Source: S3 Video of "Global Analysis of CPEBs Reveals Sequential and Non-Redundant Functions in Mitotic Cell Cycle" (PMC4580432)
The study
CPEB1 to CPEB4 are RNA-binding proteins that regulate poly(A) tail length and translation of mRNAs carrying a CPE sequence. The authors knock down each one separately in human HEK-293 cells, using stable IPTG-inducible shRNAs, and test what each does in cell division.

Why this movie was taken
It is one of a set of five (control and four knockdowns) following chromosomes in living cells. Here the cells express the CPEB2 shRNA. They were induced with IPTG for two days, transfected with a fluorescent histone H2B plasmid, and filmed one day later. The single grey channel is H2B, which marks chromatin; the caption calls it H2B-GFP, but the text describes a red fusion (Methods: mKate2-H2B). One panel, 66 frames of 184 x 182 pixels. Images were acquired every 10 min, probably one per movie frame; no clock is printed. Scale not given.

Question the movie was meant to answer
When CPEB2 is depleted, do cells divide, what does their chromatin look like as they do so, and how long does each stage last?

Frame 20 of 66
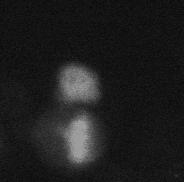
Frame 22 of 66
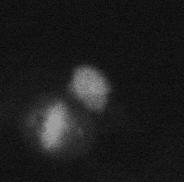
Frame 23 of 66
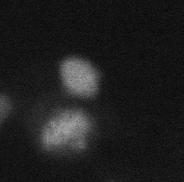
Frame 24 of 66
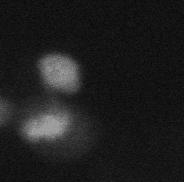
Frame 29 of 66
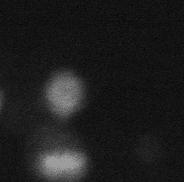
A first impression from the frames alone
The wait before anaphase outlasts the visible polar chromatin. The frames show spots and arcs beside the plate at frames 15-22. At frames 24-29 there is only diffuse haze, yet the plate stays unsplit for roughly another hour. It is established that the checkpoint normally releases anaphase fairly soon after the last kinetochore attaches. I infer that stragglers may explain only the first part of the delay. A second block could then act on an apparently full plate: faulty tension, weak APC/C activation, or altered supply of a CPE-regulated mitotic protein. Blur or tilt could still hide one unattached chromosome.

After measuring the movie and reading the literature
Metaphase delay continues after visible stray chromosomes disappear
In the one CPEB2-depleted cell filmed, the distinct stray chromosomes fade from view for about 50-60 minutes and yet the chromosomes do not separate until about 160 minutes after they fade, but the blurred, tumbling, partly cropped image cannot rule out hidden strays, and the paper already reports the long metaphase.

The tests that would decide between explanations could not be run: the film has no kinetochore, Mad2 or cyclin B signal, no depth, no rescue, and there is no second CPEB2 chromatin movie. What follows rests on one cell.

Normally a cell pulls its last chromosomes onto the metaphase plate and separates sisters soon afterwards. The reader claims that here the wait goes on after the visible stragglers have gone, so they may explain only part of the delay.

The observation holds in 1 of 1 cell. Published panels set the clock at 10 min per frame. Spots beside the plate are strong at frames 13-17, weaken, return at 21-23, and at 24-29 fall to the level of a control full plate. Chromatin separates only at frames 40-42, about 160 min after frame 24. In 3 of 3 comparison cells (control, CPEB3, a dim cell in the CPEB4 movie) a full plate splits within 20-30 min.

Several measurements speak against reading this as full alignment. Broad off-plate signal did not fall with the spots (95th percentile 48-53 before and after). Frame 20 also looked clear, then spots returned. A synthetic single chromosome out of focus is missed at frames 24-25, and one unattached chromosome can hold the checkpoint (established knowledge). After frame 29 the plate tilts, the cell is cropped by the field edge in most frames and spots return, so at most 50-60 of the 160 min look aligned. Against my own preference, blur matched to the later frames leaves the early stragglers visible, and a compact chromosome would have been seen.

I favour incomplete or unstable alignment with unseen checkpoint signalling (55%). A second block on a full plate is possible (about 15%); cohesion fatigue late (15%), H2B overexpression or stress (10%; one bright cell in the CPEB4 movie stalls while a dim neighbour divides) and pure defocus (5%) remain. Cause and mechanism are untested.

The paper already reports the main fact: misaligned plates and long metaphase, with this very cell in Fig 2A. Fig 2B, by eye, shows about a dozen of 50 cells held to the axis limit, while roughly half or more divide about on time, so the long wait is a minority outcome. I could open only the legends of supplementary Figs E and G. The nearest outside paper, on PIASgamma, shows full plates held up to 4 h 10 min with chromosomes leaving and returning; Ska loss delays alignment, then arrests metaphase. What is left is one cell's time split, and a question for Mad2 imaging.

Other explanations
(1) Second block on a truly full plate (weak APC/C activation, tension fault, failed silencing, catenation), about 15%. For: f24-29 spot score matches control, while 3 of 3 comparison cells split in 20-30 min. Against: single defocused chromosomes undetectable, unchanged broad signal, low score at f20 proved temporary. Not tested by any marker. 
(2) Cohesion fatigue or scattering as the main cause of the late part (f30-39), about 15%. For: rounder mass, rising spots, rotation, as described for scattering (PMC3149067). Against: the plate already turns by f18-22, before any clear plate; tilt and cropping give the same picture; two fairly compact masses form. 
(3) H2B overexpression, light or general stress rather than CPEB2 loss, about 10%. For: in the CPEB4 movie the bright cell stalls with polar chromatin while 1 dim cell in the same field divides in about 40 min (brightness by eye). Against: 50-cell plots show more long metaphases in CPEB2-KD than in control. 
(4) The clear window is purely defocus, about 5% as a sole account of f24-29: matched blur leaves the early load visible, but 3.5 px blur would hide f18-19; as a contributor hiding one or two chromosomes it is part of the best explanation.

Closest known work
PMC4580432 (source, opened): same cell and same long metaphase; what is left is only the split into before and after visible clearing, in 1 cell. PMC1762334 (PIASgamma, opened), nearest outside paper: in depleted HeLa cells normal plates hold up to 4 h 10 min, chromosomes may leave and realign before anaphase, checkpoint active; same pattern, different gene, far better tested; there the plates form on time, here alignment is slow. PMC4821802 (Ska, opened): delayed alignment and then metaphase arrest, linked to PP1 recruitment; same two-phase delay. PMC3149067 (opened): long metaphase leads to scattering and rotation. PMC3492190 and PMC6359495: abstracts only. Three searches with CPEB2 found no other mitotic CPEB2 study.

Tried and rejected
Repeats or splices: none. 'Stragglers vanish only through blur': rejected for the load of f13-17 at matched blur, not for one or two chromosomes or for stronger local defocus. 'Anaphase begins near f30': rejected; separation is at f40-42. Using f30-39 as aligned metaphase: rejected for tilt and cropping. S5 brightness check gave only whole-field maxima, so bright versus dim is by eye. First segmentation merged other objects at f33, 37 and 41; those areas were not used. S8 was opened but shows no chromatin. Supplement pictures could not be opened.

